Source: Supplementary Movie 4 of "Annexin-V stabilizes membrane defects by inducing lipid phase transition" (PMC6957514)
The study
The authors use high-speed atomic force microscopy (HS-AFM), fluorescence methods and simulations to ask how annexin-V (A5), a protein that binds negatively charged membranes when calcium is present, acts on the membrane beneath it. The wider interest is repair of injured cell membranes.

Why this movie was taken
To follow one finite membrane patch in real time around the addition of A5. There are no cells. The patch is a synthetic lipid bilayer (DOPC/DOPS 50:50) on mica, in buffer with 2 mM calcium. A5 purified from human placenta is added to the fluid cell to 0.2 µM; the exact clock time of addition is not stated. Single panel, no fluorescent markers: HS-AFM records surface height, shown in false colour (normally brighter means higher; no colour scale is given). Image size 445 × 510 nm, 1 s per frame, 87 frames; printed clock 0 to 86 s.

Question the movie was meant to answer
Do the membrane patch and its surface change when annexin-V is added, and if so how and when?

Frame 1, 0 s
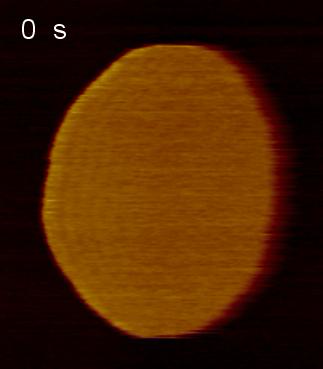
The system is an isolated island of fluid lipid bilayer resting on mica, bathed in calcium but as yet showing no sign of protein. Half its lipids are zwitterionic DOPC and half are anionic DOPS, the phosphatidylserine that annexin-V recognises. Both are unsaturated, so the lipids should diffuse freely within each leaflet. Calcium probably also helps hold the negative bilayer to the negatively charged mica.

In other work, annexin-V docks through calcium ions bridging its convex face to phosphatidylserine headgroups, then assembles into trimers and two-dimensional crystals, a coat thought to help seal torn plasma membrane. Because calcium is already present, adding A5 tests what the protein itself does to the lipids beneath it. The patch's free edge matters here: the membrane could spread, shrink or change shape, which a continuous bilayer could not readily reveal.

At 0 s the patch is a single intact sheet, roughly 320 by 400 nm, with bare mica around it. Its smooth, rounded outline fits line tension minimising the exposed edge, although the blurred edge on one side probably reflects the tip tracking the step down poorly. The surface is nearly uniform in height, with no resolvable lattice or protein clusters. A5 is therefore either absent or too sparse or mobile to detect.

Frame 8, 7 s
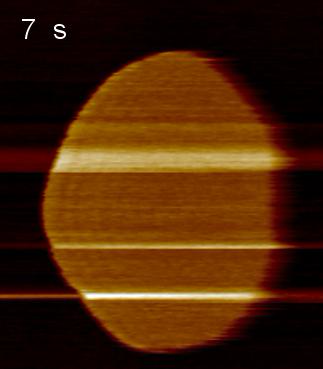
The bilayer patch stays intact and essentially unchanged for these 7 s, with no visible response to annexin-V. Its outline remains smooth and rounded. The edge shifts and reshapes only slightly from frame to frame, as expected from scan drift plus a fluid membrane rim that fluctuates while line tension keeps it short. No steady spreading or shrinkage emerges.

The apparent drop in height around 4 s has reversed by 5 s. The tall bands from 6 s onward run along scan lines and, where strong, cross bare mica as well as lipid, so they are jolts to the height reading rather than protein on phosphatidylserine. They could come from A5 solution being introduced into the fluid cell, which would briefly disturb the cantilever, but the frames alone cannot confirm this.

Between the bands the surface is still even, with no clusters or lattice. If A5 has arrived, too little has bound, or it is too mobile, to be resolved.

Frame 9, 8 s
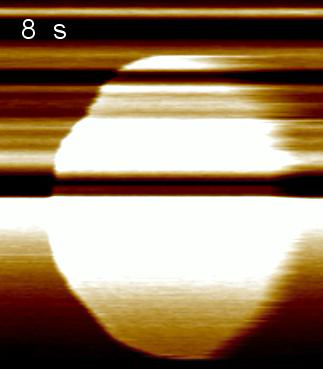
The bilayer patch survives a strong disturbance of the fluid cell, most likely the injection of A5, though the clock time of addition is not given. Apparent height jumps on bare mica and lipid together, so the cantilever is being pushed or its baseline shifted; a protein layer selective for phosphatidylserine would raise the lipid alone. The largest jump starts abruptly and decays smoothly over the later part of the scan, where mica returns to near its usual level and the membrane still stands above it as one continuous sheet.

The patch's outline is kinked and slightly displaced, but drift during the scan can explain that, so I would not read it as the membrane changing shape. Saturated height hides most of the surface, leaving binding untestable here. If this is the injection, A5 must still mix and diffuse to the membrane before calcium can bridge it to phosphatidylserine, so any true response should outlast this disturbance.

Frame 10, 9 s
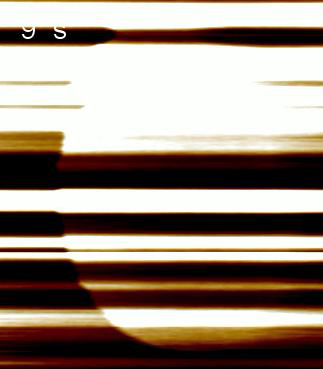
The bilayer is still in place beneath the disturbance, which has grown stronger rather than settling after 8 s. Apparent height now swings repeatedly between extremes, and each swing spans bare mica and lipid alike, so the fluid or cantilever is being disturbed and the lipid is not thickening and thinning. Repeated jolts within one second fit continued injection and mixing of A5 solution better than a single knock, though this remains an inference.

The membrane's step up from mica persists along one side in many of the scan lines, and its curved lower rim is still traceable, so the patch has neither detached nor broken up on a large scale. The opposite rim is mostly lost, probably because the tip fails to follow the step down; that is not evidence of spreading. Small offsets of the visible rim are within what this motion could cause.

A5 may be reaching the phosphatidylserine now, but no binding or lattice can be resolved.

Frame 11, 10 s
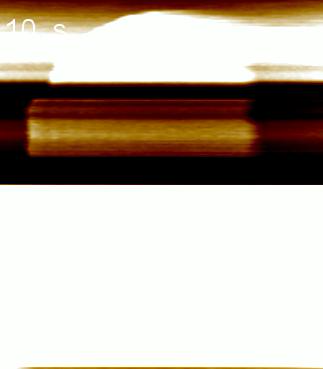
The bilayer patch is still a continuous sheet at near its starting width, so the disturbance has not torn, detached or measurably spread it. In the short stretch of scan where height is readable, lipid steps up from mica at both rims, about 310 nm apart, against roughly 320 nm at the start. The far rim, lost at 9 s, is back, which supports reading its absence as poor tip tracking rather than spreading.

One rim is offset by about 30 nm between neighbouring readable bands. A jump that sudden is more likely the tip or sample being displaced than the membrane edge flowing.

The lower half of the scan then saturates over mica and lipid alike, hiding the rest of the patch. This fits continued, probably injection-related, disturbance and cannot be a phosphatidylserine-specific coat. Within the readable strip the lipid surface is fairly even, without lattice or clusters, and the slightly raised rim is probably tip overshoot. A5 binding therefore remains unresolved, not excluded.

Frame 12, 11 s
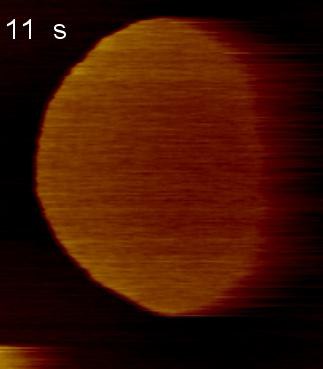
The bilayer has come through the disturbance whole, without large-scale spreading, shrinkage or tearing. Once the height reading settles, it is again one continuous sheet about 305 nm wide and 410 nm long, close to its starting size. Its smooth, rounded outline suggests that line tension still governs the fluid rim; the slightly straighter lower flank is within what scan drift could produce. The long smear beyond the far rim is poor tip tracking, not lipid flowing onto mica.

This recovery supports reading the jolts as mechanical, probably from A5 injection. If A5 is now in the buffer, calcium could already be bridging it to phosphatidylserine, but no lattice or clusters are resolved. A sparse, mobile or even uniform layer could escape notice, since absolute height cannot be compared across the jolts. The gentle dip toward the centre follows no protein-like boundary and is probably a scan background.

A raised area at the lower corner may be a neighbouring bilayer patch brought into view by a shift of the field, but its identity is uncertain.

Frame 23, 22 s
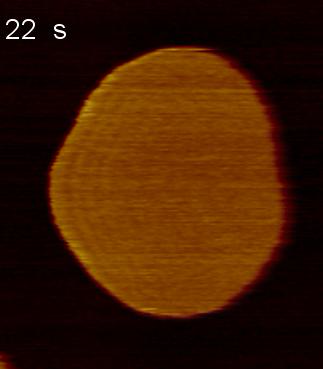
The membrane patch has begun to contract, the first lasting change after the disturbance. Between 13 and 22 s its length falls steadily from about 400 to 370 nm while its width stays near 325 nm, so the footprint loses roughly 7%. The retreat is mainly at one end and the adjoining flank, which flattens and becomes slightly indented by 22 s. The shortening is too persistent for rim flicker, and steady drift would displace the patch more than shrink it. The neighbouring patch's visible part also dwindles, but it lies at the frame's edge.

Line tension alone would round the bilayer without reducing its area. Probably A5 is now bound through calcium to phosphatidylserine, drawing the lipids into tighter packing; lipid loss or tip drag remain possible.

No lattice is resolved. The faint arcs parallel one rim only, so they are more likely tip ringing after the step up than A5 rows.

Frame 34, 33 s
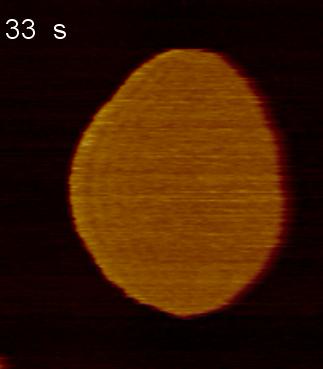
The bilayer keeps contracting, but now across its width instead of along its length. Width falls from about 325 to 295 nm while length stays near 370 nm, so the footprint loses roughly another 10%, with much of the narrowing after 28 s. Width is read within single fast scan lines, which slow drift barely distorts, so this strengthens the case for real shrinkage.

Most of the retreat is along one long flank; the opposite rim hardly moves. The indentation seen at 22 s becomes convex by 31 s, so the rim still appears fluid enough for line tension to smooth it, although small irregularities remain. Uneven mica adhesion could pin the opposite rim. The retreating flank is also the one the tip climbs, so mechanical pushing is not excluded.

Lipid condensation under calcium-bound A5 remains the likely cause. No lipid debris appears on mica, but dispersed lipid loss would be invisible. No lattice or clear height gain yet shows the protein itself.

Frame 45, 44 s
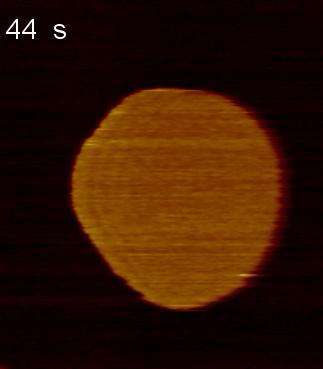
The bilayer keeps contracting and loses area faster than before. Between 33 and 44 s its length falls from about 370 to 305 nm while its width barely changes, at about 295 nm, so the footprint shrinks by roughly 18%. About 25 nm goes in the first 2 s and the rest more steadily, mostly from one end. Line tension is probably rounding the rim, but rounding at constant area would have widened the patch.

The flank the tip climbs hardly moves now, which weakens the tip-pushing explanation offered at 33 s. Scan drift strong enough to shorten the patch this much would also carry it out of view.

About 34% of the original footprint has now gone, which is more than I would expect from fluid-to-gel packing alone. The membrane's height has stayed flat since the jolts, whereas lipids squeezed into a third less area should form a clearly thicker sheet. A5 bound to phosphatidylserine may still be drawing lipids together, but some lipid has probably left the patch. The rim still reshapes, so the patch is not yet rigid, and no lattice is resolved.

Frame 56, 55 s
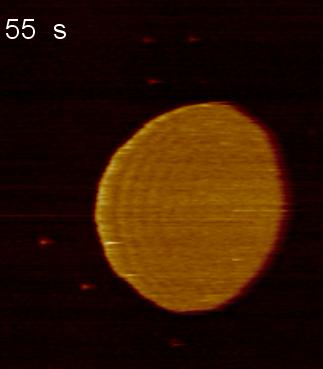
The bilayer finishes nearly all its contraction, and its surface changes for the first time. The footprint falls about 15% by 53 s, width from 293 to 265 nm and length from 306 to about 287 nm, then holds to 55 s with about 44% of the original gone. The flank the tip climbs accounts for most of the narrowing, while the opposite rim stays put, so tip pushing is open again.

At 48–49 s the membrane's height steps up slightly and stays up. Denser lipid packing would do this, and so would a layer of A5 too mobile to image; in other work, bound A5 trimers show only as streaks along scan lines before they crystallise [PMC6255864]. A brighter rim and stronger tip ringing begin together with the step, so a change in imaging force is not excluded. The rise looks far too small to hold all the missing lipid, so some has probably left. From 52 s a few tall streaks flicker along the far rim, probably mobile A5.

Small particles settle on the mica from 48 s, and a trio beyond one end stays within about 15 nm from 50 s on, which rules out drift as the cause of the retreat. They are probably A5 adsorbed through calcium, or lipid fragments. No lattice is resolved.

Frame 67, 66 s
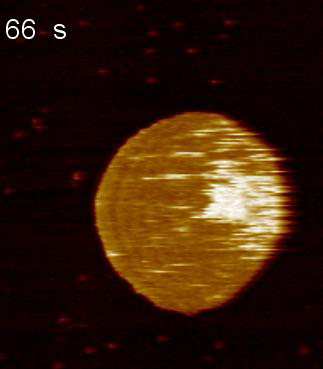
Contraction has all but stopped as a taller layer begins to build on the bilayer, probably A5 collecting into a coat. The footprint loses only about 3%: width stays near 265–270 nm and length falls from about 287 to 280 nm. From 56 s tall, brief streaks recur and multiply along the rim opposite the climbed flank. They spread inward by 62–64 s, and at 66 s some have merged into a solid area with frayed borders. Unlike the earlier jolts, they lie mainly on lipid. Changes between neighbouring scan lines, and loss of many near one end after 64 s, suggest mobile A5 trimers that stabilise on meeting.

Rolling or lifting of the membrane is an alternative, but that rim has not retreated. If this is A5, nearly all the contraction preceded a visible coat, so mobile, unresolved A5 may have driven it. The climbed flank now wavers slightly less between frames, about 1.6 nm against about 2 nm during contraction, so the edge may have stiffened before any coat reached it.

Particles on mica rise from about six to roughly twenty-five, even far from the patch, favouring A5 from solution over shed lipid. No lattice is resolved.

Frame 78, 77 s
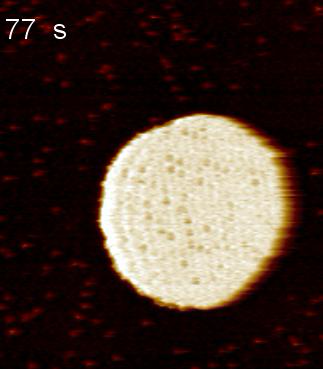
A5 now crystallises across the whole bilayer, going from a small nucleus to a nearly complete coat by about 75 s. The taller layer spreads from the rim where it began toward the opposite flank at roughly 20 nm per second, leaving two uncoated crescents that close last. A single advancing front points to cooperative assembly, with phosphatidylserine-bound A5 joining at the edge; the frayed border suggests subunits still attach and detach there. Coverage with no loss of footprint rules out the rolling or lifting I raised at 66 s.

Pits about 10 nm wide dot the coat. Taken together from about 70 s, they fall on one six-fold lattice with a repeat near 15 nm, in the same orientation across both halves of the patch, so the coat is probably a single crystal grown from one nucleus. The A5 p6 lattice repeats every 17.7 nm [PMC9778525] and shows dark vacancies where its central trimers are missing [PMC13088367]; the difference in spacing is probably scale error. A group of four pits keeps its arrangement from 72 to 77 s, so the coat is solid; others fade, probably as trimers fill them.

The footprint stays level, so contraction came before crystallisation. Particles on mica roughly triple, consistent with A5 still arriving from solution.

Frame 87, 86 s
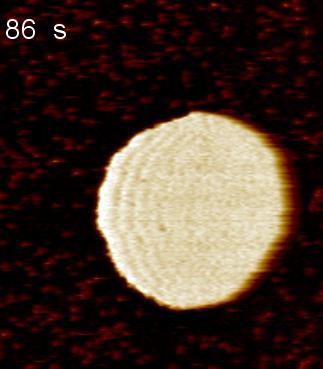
A5 now finishes its coat by filling the remaining holes, while the membrane beneath holds its size. Some three dozen clear pits at 77 s thin out by 80 s and are nearly gone by 82–83 s, with one clear pit left at 86 s. Trimers probably drop into p6 vacancies. A lattice of the repeat seen here would have about 300 such sites over this patch, so most were probably already occupied. The lattice pattern also fades as the pits go, so tip blunting could hide some of them, but particles on mica stay distinct.

The footprint stays near 275 by 275 nm, about 44% below its start. Contraction had stopped some 20 s before the coat closed, so the crystal probably preserves the shrunken shape more than it creates it. The rim now wavers least of all, by about 1.5 nm between frames, and a slight corner at one end recurs rather than rounding off for good. Both suggest that a stiff coat resists line tension. Such a cover could help hold a torn membrane's edge.

Particles on mica increase about 2.5-fold, so A5 still arrives from solution.

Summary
Annexin-V (A5) uses calcium to bridge its convex face to phosphatidylserine, here in a fluid DOPC/DOPS bilayer island free to change area on mica. From 0 to 7 s the patch was stable, about 320 by 400 nm. Strong height jolts, probably from A5 injection, crossed mica and lipid alike until about 11 s and left the patch intact. From about 13 s it contracted, first in length, then in width, losing about 44% of its footprint by 53 s, when contraction nearly stopped. Mobile, unresolved A5 probably drew the lipids together, probably with some lipid loss. At 48–49 s the membrane's height stepped up slightly and particles, probably A5, began to settle on mica. Streaks flickered at one rim from 52 s, multiplied from 56 s, consolidated by 66 s and swept across the membrane by about 75 s. Pits in this coat share one six-fold lattice, consistent with a single A5 p6 crystal, and were nearly gone by 83 s. The patch ended about 44% smaller and stable.

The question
Yes: both the patch and its surface change. The bilayer shrinks from about 13 to 53 s (compare 0, 22 and 53 s), rises slightly at 48–49 s, then gains a taller coat that consolidates at about 66 s, covers it by 75 s and fills its holes by about 83 s (55 and 86 s). The movie answers clearly whether and when the membrane changes, but only partly how. The 8 to 10 s frames probably mark injection, but the addition time is not stated. Bound A5 during contraction and lipid order are not resolved, and there is no buffer-only injection. In another movie of the study, of small patches with no coat visible and no A5 mentioned, total area fell only about 8% in 36 s, against nearly 40% here from 14 to 50 s, so scanning alone is unlikely to explain the shrinkage. A5-driven condensation is the best inference, with tip effects and lipid loss still possible.

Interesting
1. Nearly all the contraction came before any visible coat, so crystallisation may not be needed for it. I am confident of the order, less of the cause. In other work, bound A5 trimers move too fast to image before they crystallise [PMC6255864]. Adding a crystallisation-defective A5 mutant that still binds membrane, alongside a buffer-only injection, would test this. The 44% loss came with only a slight height rise, too little for packing alone; fluorescent lipids, with released lipid collected, could separate condensation from loss.

2. The coat began at one rim and crossed as a single front with one lattice orientation, more than 10 s after contraction had nearly stopped. Nucleation may need a threshold A5 density or a favourable edge. The front and shared lattice are clear, the cause a guess. Varying A5 dose, scan direction and patch size would show whether nucleation follows concentration, tip or edge.

3. One rim barely moved while others retreated, and the rim wavered less once contraction ended and least under the coat. This suggests local mica pinning, then a membrane and coat stiff enough to resist line tension. Confidence is moderate to low. Rotating the scan and removing calcium with EGTA, to see whether the patch rounds or re-expands, would test both.

